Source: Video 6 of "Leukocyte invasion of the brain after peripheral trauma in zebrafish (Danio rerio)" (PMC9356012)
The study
The authors cut off the tip of the tail of anaesthetised zebrafish larvae at 3 days post-fertilization, beyond the reach of the caudal blood circulation, and study leukocytes, inflammation and behaviour afterwards. They compare injured and uninjured larvae, with and without a mutation in the cytokine gene il1b.

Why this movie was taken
It is one of a set of time-lapse light-sheet movies of the head at 4 days post-fertilization (1 day after injury in injured larvae), with larvae anaesthetised and mounted in agarose. The line is Tg(kdrl:GFP;coro1a:DsRed): kdrl:GFP marks endothelial cells of blood vessels, and coro1a:DsRed marks leukocytes (macrophages, neutrophils, lymphocytes). From the shapes, vessels appear white (green-tinged) and leukocytes magenta; the colours are not stated. Single panel. Red arrows were added by the authors to point out leukocytes. The caption does not say whether this larva was injured or give its il1b genotype; the text cites the movie when discussing injured larvae. Frame interval and scale are not given.

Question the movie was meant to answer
Where are leukocytes in this part of the head, do they move or change shape, and how do they relate to the blood vessels?

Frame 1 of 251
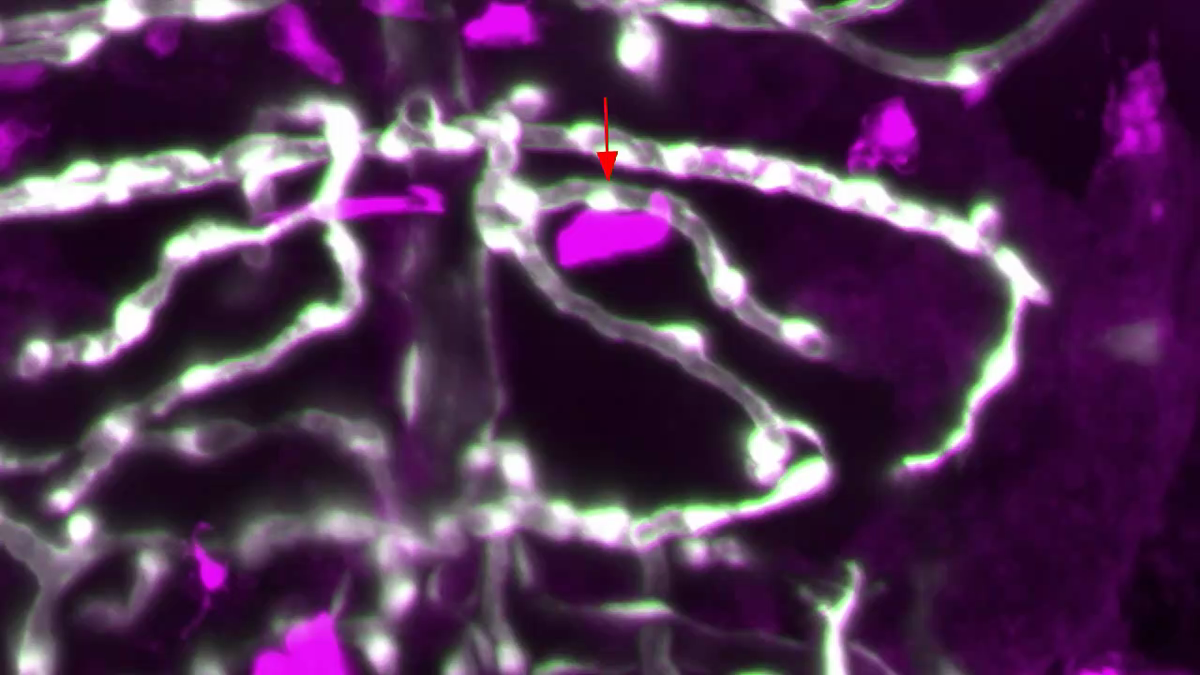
This is the living head of a 4-day-old zebrafish larva, near the mid-hindbrain boundary, where a young vascular network and resident or patrolling leukocytes share the tissue. Endothelial cells, marked by kdrl:GFP, form narrow tubes with paler lumens; the bright swellings along them are probably endothelial cell bodies bulging around nuclei. Branches extend to either side of a broad, faint vessel that probably lies near the midline. In larval fish generally, such vessels carry blood and can carry leukocytes, although diffusion alone can meet the tissues' need for gas exchange at embryonic stages (PMC8060465). Macrophages and microglia survey the tissue between vessels by extending and retracting processes.

Coro1a:DsRed marks leukocytes as a class, so shape only hints at type. The arrowed cell is large, compact and smooth-edged, lying mostly outside a curved vessel branch with a small knob overlapping its wall. That suggests a perivascular position, though overlap in depth could mimic contact. Across the presumed midline vessel, another leukocyte is drawn out thin beside a branch, as a crawling cell might be. A small cell with fine processes looks microglia-like, and others are rounded or ragged.

The study asks whether a distant tail wound alters brain leukocytes, and whether il1b matters. This larva's injury status and genotype are unstated, and one frame cannot show whether these cells are migrating or simply probing.

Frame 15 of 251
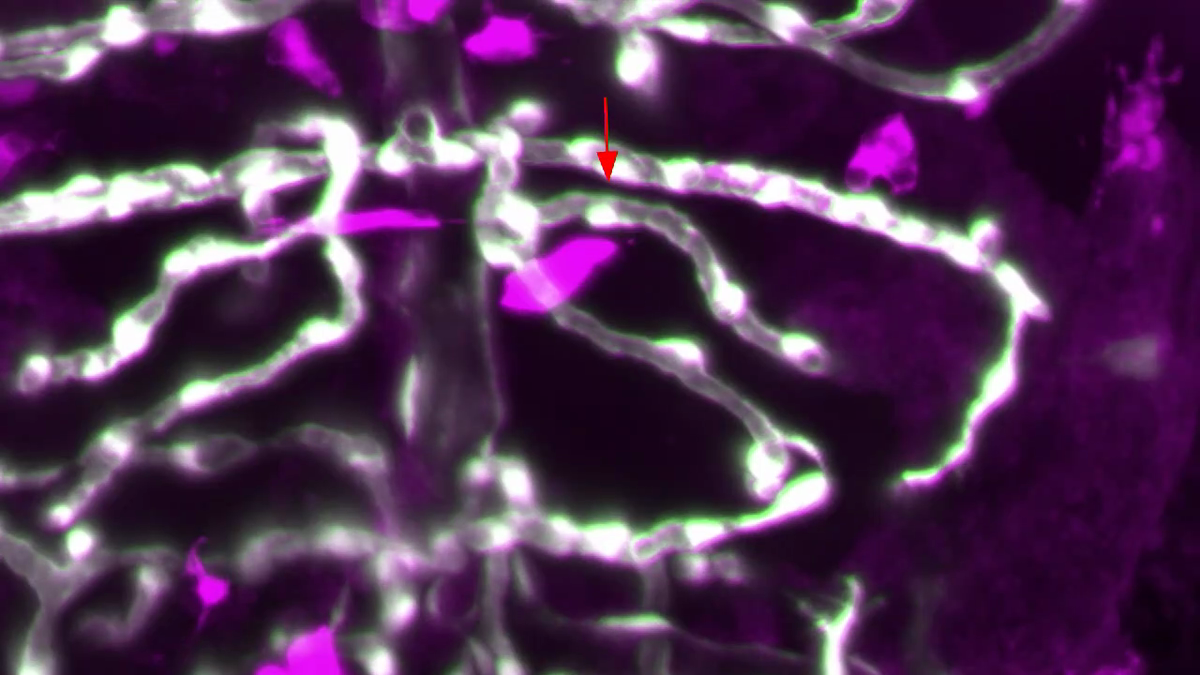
The arrowed leukocyte is migrating, not just probing. Its body has left the curved branch and moved toward the midline, and it now lies obliquely across the root of the neighbouring branch. The whole tissue drifts slightly tailward in the same interval, but the cell shifts by about half its own length relative to the vessels, so drift does not explain its movement. The cell is far wider than that vessel and sticks out on both sides, so it is probably crawling over or under the wall rather than riding in the lumen. Its broad front and tapered rear, with a tiny coro1a:DsRed speck left behind, suggest actin-driven protrusion ahead and contraction behind. The knob that overlapped the first branch is gone, so any contact there was not held. Its motion comes in two jumps with the whole field frozen between, probably held time points rather than real pauses.

Other leukocytes remodel with little travel. The thin cell across the midline loses its hooked tip and extends a fine process toward the midline, the microglia-like cell shortens its lower process, and the small rounded hollows at the base of a ragged cell enlarge, possibly as phagosomes.

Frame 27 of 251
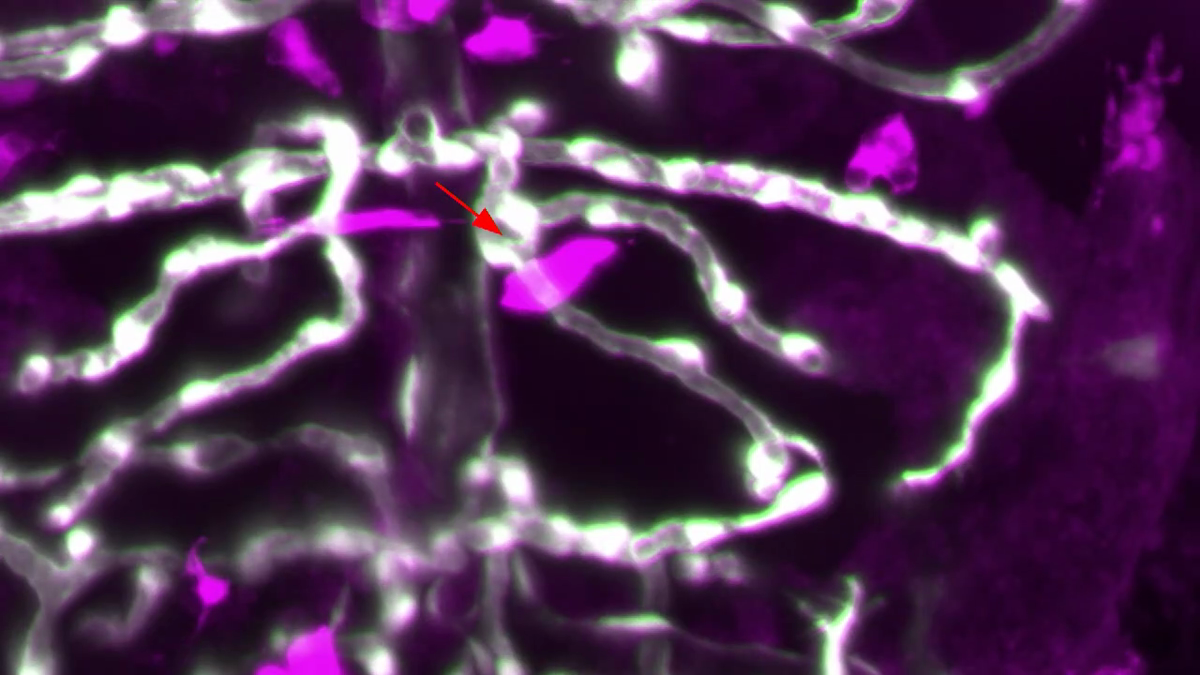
Neither the leukocytes nor the vessels visibly change over this interval. Every outline is the same, including the arrowed cell and the fine process the thin leukocyte sends toward the midline, so this is almost certainly one held time point and says nothing about whether the migrating cell paused.

The authors' arrow has moved to the vessel junction, with the migrating leukocyte on one side of it and the thin leukocyte's fine process approaching from the other, so it could mark either cell. The branch's kdrl:GFP signal continues through the overlap with the migrating leukocyte, with no visible narrowing or bulging, and the leukocyte extends past both walls. This supports the earlier view that most of the cell is outside the lumen, against or near the wall. A projected view cannot separate true contact from passing above or below, nor exclude that a small part of the cell is crossing the endothelium.

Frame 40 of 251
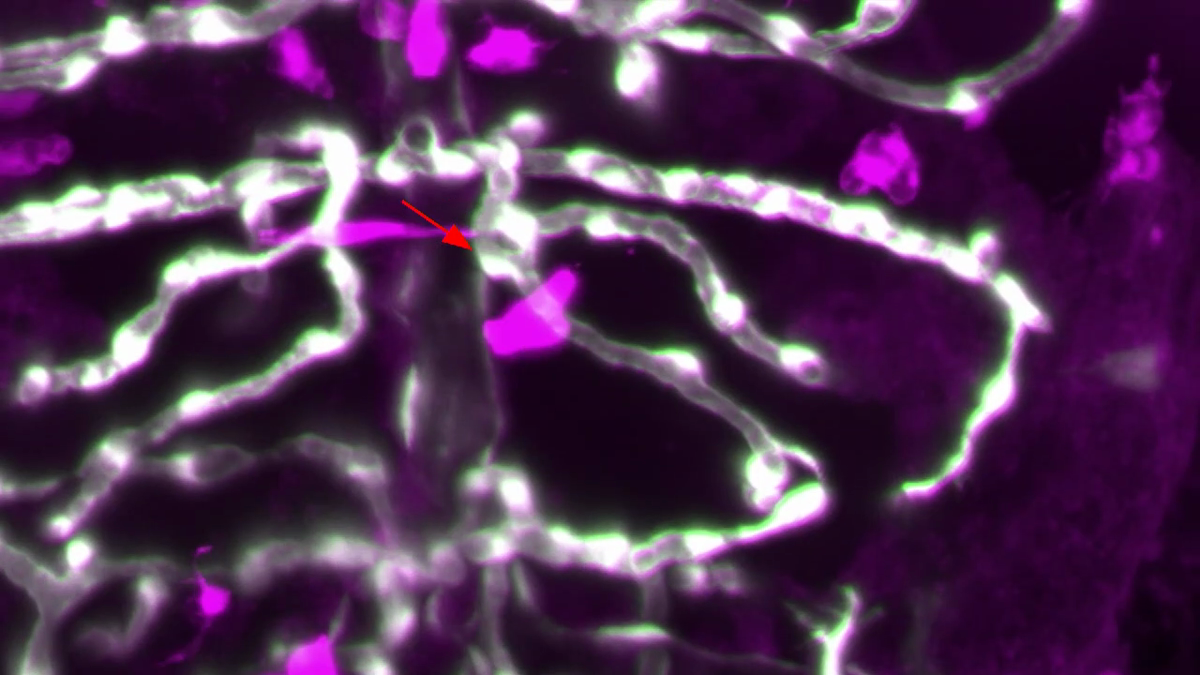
The arrowed leukocyte keeps crawling across the branch toward the midline, in two more steps. Its rear first shortens while the front rounds out beyond the vessel; then the front flattens into a broad, blunt edge that reaches the margin of the midline vessel, leaving a narrow tail across the branch. This fits actin-driven spreading ahead and contraction behind. The branch stays open and undistorted as most of the cell passes beyond it, strengthening the case for movement over or under the wall. The earlier coro1a:DsRed speck stays behind and a fainter one appears near the tail, possibly shed membrane or retraction-fibre remnants.

A second smooth leukocyte comes into view from the headward side and advances along the midline vessel toward the junctions. The thin leukocyte's process now spans the midline vessel and overlaps the junction opposite, perhaps using the perivascular surface as a track, though depth is unresolved. The microglia-like cell rounds its body and lengthens its lower process, consistent with probing. The ragged cell's rounded hollows rearrange while it stays in place.

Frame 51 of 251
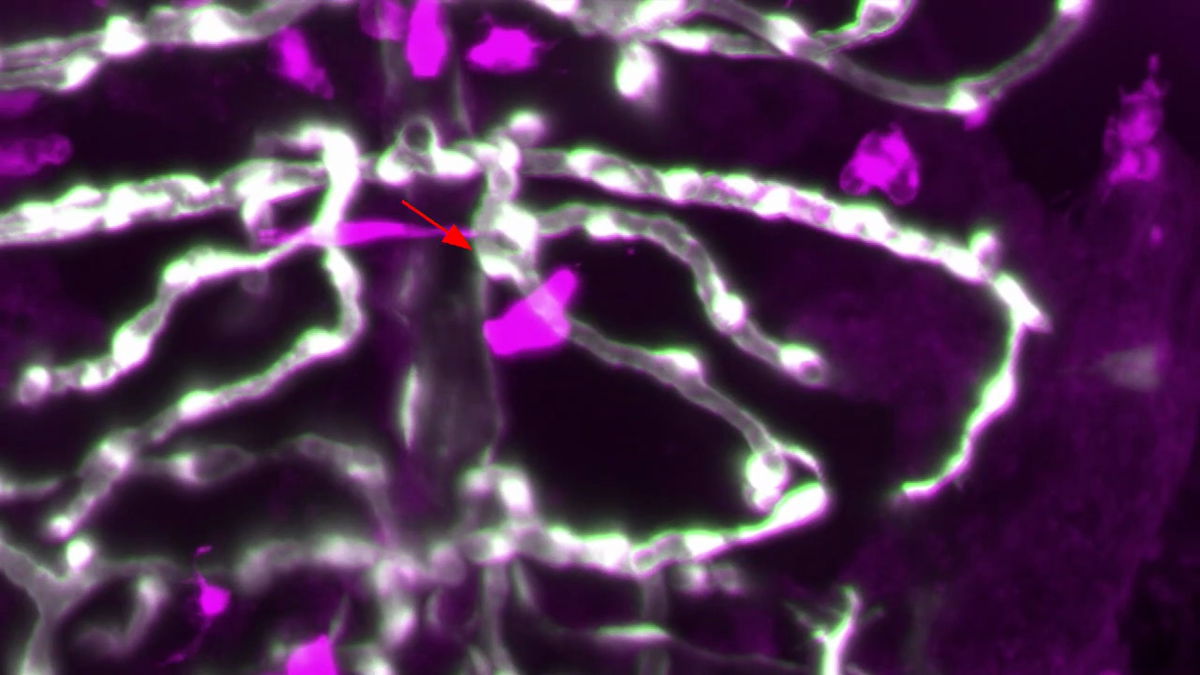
The system shows no change over this interval. The migrating leukocyte keeps its blunt front at the margin of the midline vessel and its narrow tail across the branch, and the thin leukocyte, the microglia-like cell and the hollows of the ragged cell are also unaltered. Living cells that were remodelling a step earlier would hardly all stop together, so this is again probably one held time point. It cannot tell us whether the migrating cell has stalled at the midline vessel or is about to follow or cross it.

The authors' arrow rests at the midline-facing edge of the vessel junction, where the thin cell's process ends and well away from the migrating leukocyte. It therefore probably marks that process meeting the junction.

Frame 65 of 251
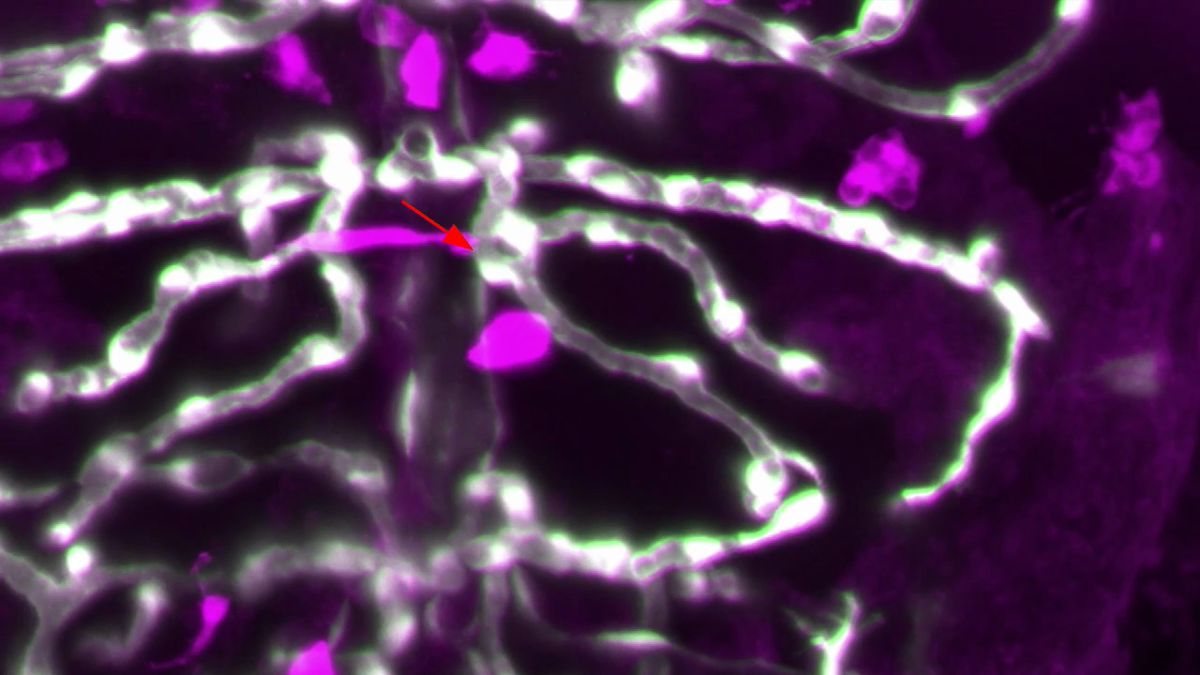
The arrowed leukocyte clears most of the branch and gathers itself at the midline vessel. It first draws in its narrow tail, then rounds into a compact body whose rear still abuts the branch, with a small blunt point over the midline vessel's margin. The branch behind it is intact and open, which favours crawling past the outside over passage through the wall. Its front gains little ground while the rear catches up, as expected when rear contraction dominates.

The thin leukocyte shifts its mass forward. Its trailing end pulls in to the branch it lay beside, its bridge across the midline thickens, and a small bulb forms at the tip by the opposite junction. Cytoplasm is probably flowing into an anchored leading process, and this strengthens the case that the arrow marks this contact, though depth remains unresolved.

The midline leukocyte keeps advancing toward the junctions along the midline vessel. The microglia-like cell stretches its body downward, and the ragged cell's hollows rearrange again while it stays in place.

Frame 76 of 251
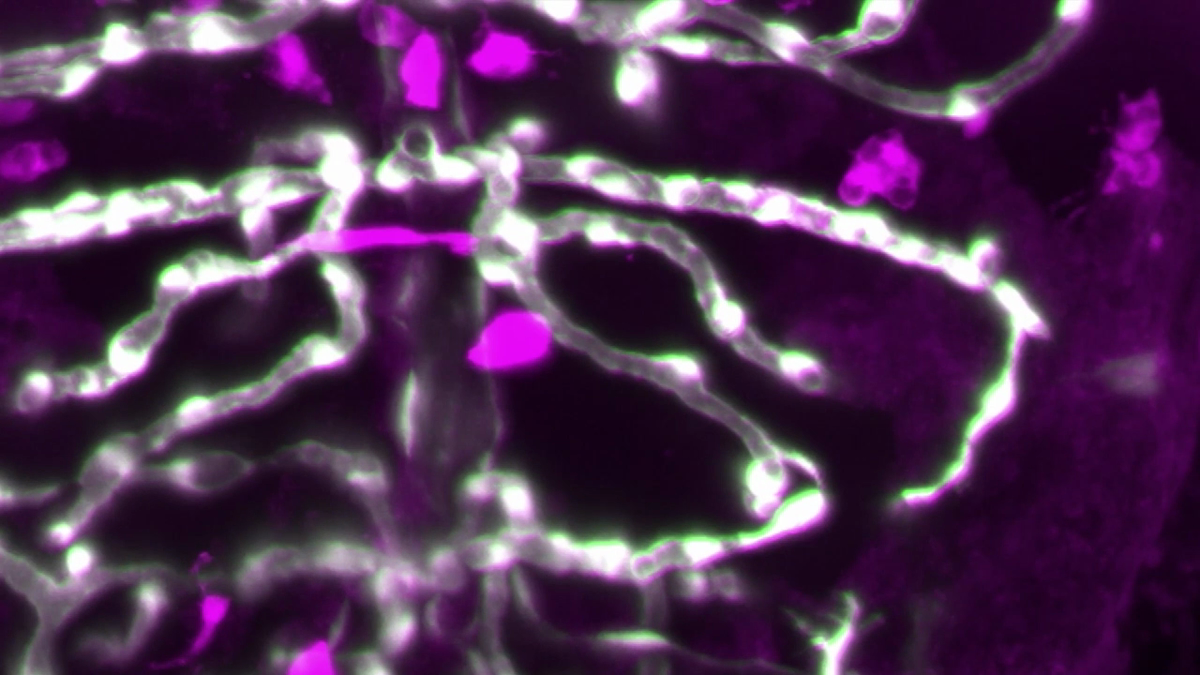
The leukocytes and vessels do not visibly change over this interval, so this is probably another held time point and not a pause in migration. The rounded leukocyte still rests against the midline vessel's margin, and the thin leukocyte still bridges the midline.

The authors' arrow has gone, uncovering the thin cell's leading end. Its cytoplasm is thickest partway along the bridge, narrows to a neck, then widens slightly into a blunt, uneven tip that stops at the near wall of the opposite junction. No coro1a:DsRed signal clearly continues from it into the junction's lumen, and the kdrl:GFP outline there is undisturbed. The tip is therefore probably touching or probing the outside of the endothelium, perhaps as an adhesive foothold for pulling the body across. Overlap at different depths remains possible, and nothing here yet shows entry into the vessel.

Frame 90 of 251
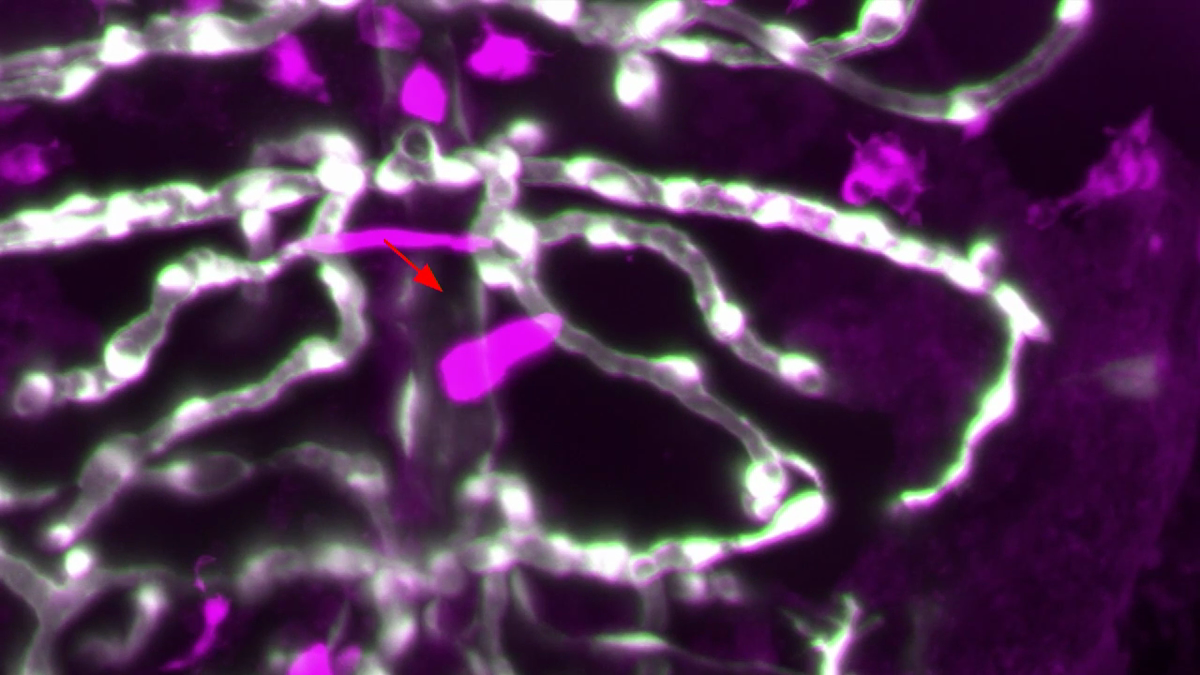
The migrating leukocyte pushes its front across the near margin of the midline vessel while its rear reaches back over the branch, so it stretches at both ends before its front swells into a broad lobe. This fits actin-driven spreading with the rear still attached, so the cell has not yet finished crossing the branch. The vessel's faint kdrl:GFP margin runs straight across the cell, which stays wide there with no hourglass-like waist. Passage over or under the vessel is therefore likelier than squeezing through its wall, though depth is unresolved.

The thin leukocyte's neck fills out, and its tip then advances slightly over the opposite junction, consistent with cytoplasm flowing forward while its rear stays put.

Other leukocytes are also active: the one along the midline becomes more compact as it nears the junctions, the microglia-like cell thins and redirects its lower process, and the far lateral ragged cell extends a long, knob-ended process toward the midline, probably sampling tissue. The vessels hold their shape throughout.

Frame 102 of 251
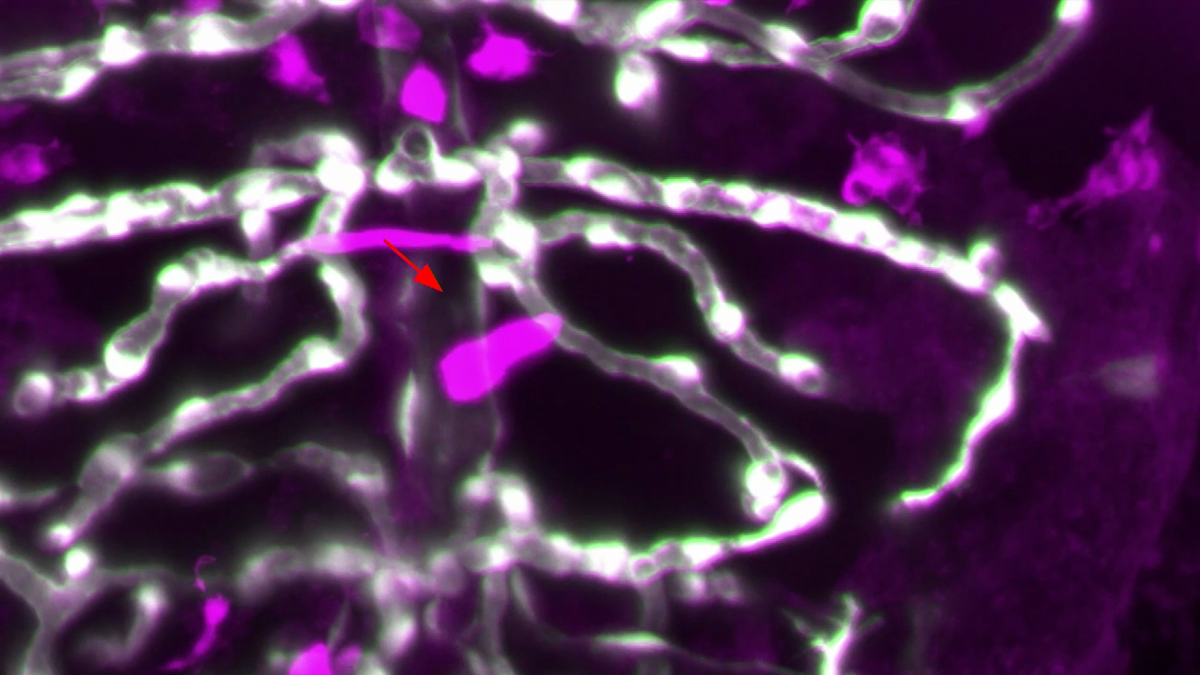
Neither the leukocytes nor the vessels visibly change over this interval. The migrating leukocyte keeps its broad lobe over the midline vessel and its rear on the branch, and even the fine processes of the microglia-like and ragged cells hold every detail. Cells that were all remodelling just before would not stop together, so this is probably another held time point and not evidence of a pause.

The authors' arrow points toward the migrating leukocyte's front over the midline vessel, so they are probably highlighting this crossing. The cell overlaps two vessels at once, its rear on the branch and its front past the midline vessel's near margin, and the kdrl:GFP outline of each continues through the overlap. That fits a cell using the outer surfaces of both vessels as footholds, though a projected view cannot exclude that its front lies inside the wide midline vessel.

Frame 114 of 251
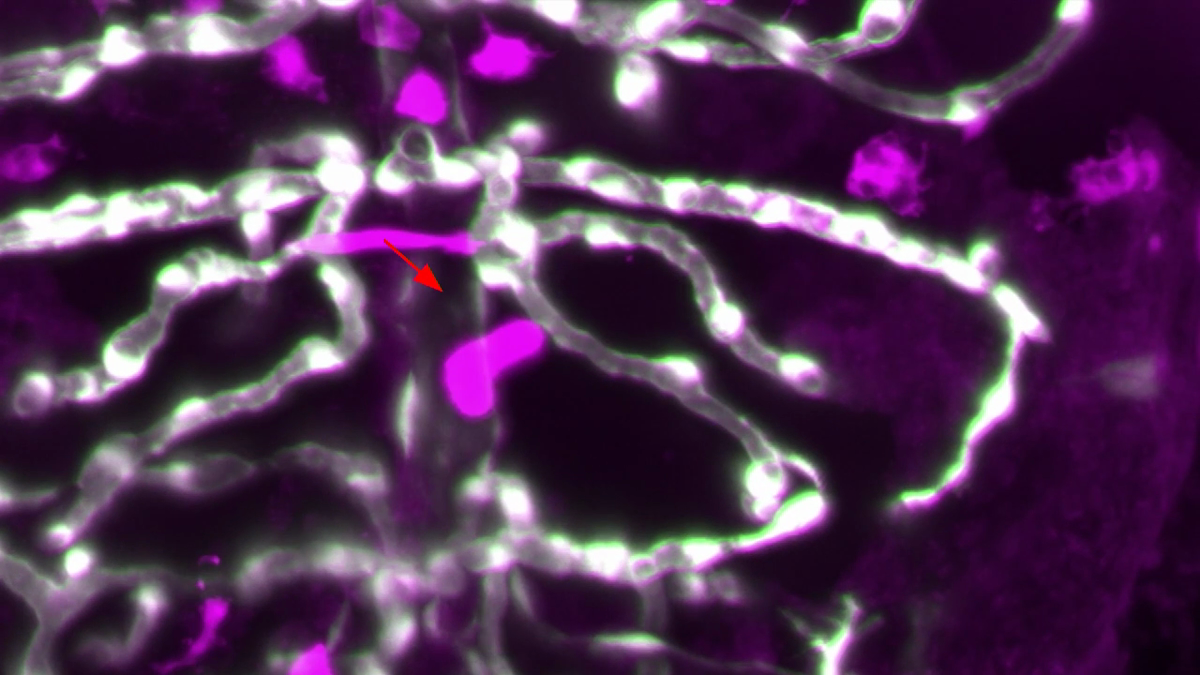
The migrating leukocyte turns at the midline vessel. In one step its rear pulls back to the near wall of the branch, while its front swells into a lobe running along the vessel's length, so the body bends where it meets the margin. This fits the cell redirecting actin-driven protrusion while its rear contracts. The lobe now lies almost wholly within the vessel's outline, as expected if it follows the outer surface. However, that position would also fit a front inside the lumen, so this step weakens my preference for simple passage over or under. The body stays broad at the margin, without an obvious waist, and depth remains unresolved.

The thin leukocyte's tip withdraws slightly, leaving a fine point against the opposite junction, so its earlier advance was reversible probing. The far lateral ragged cell draws its upper part down and toward the midline, becoming more compact. The knob of its process stays where it was while the strand behind it thins almost out of sight, so the tip is probably anchored in the tissue. The microglia-like cell lengthens its body while its hooked upper process thins to a broken line. The endothelial network is unchanged.

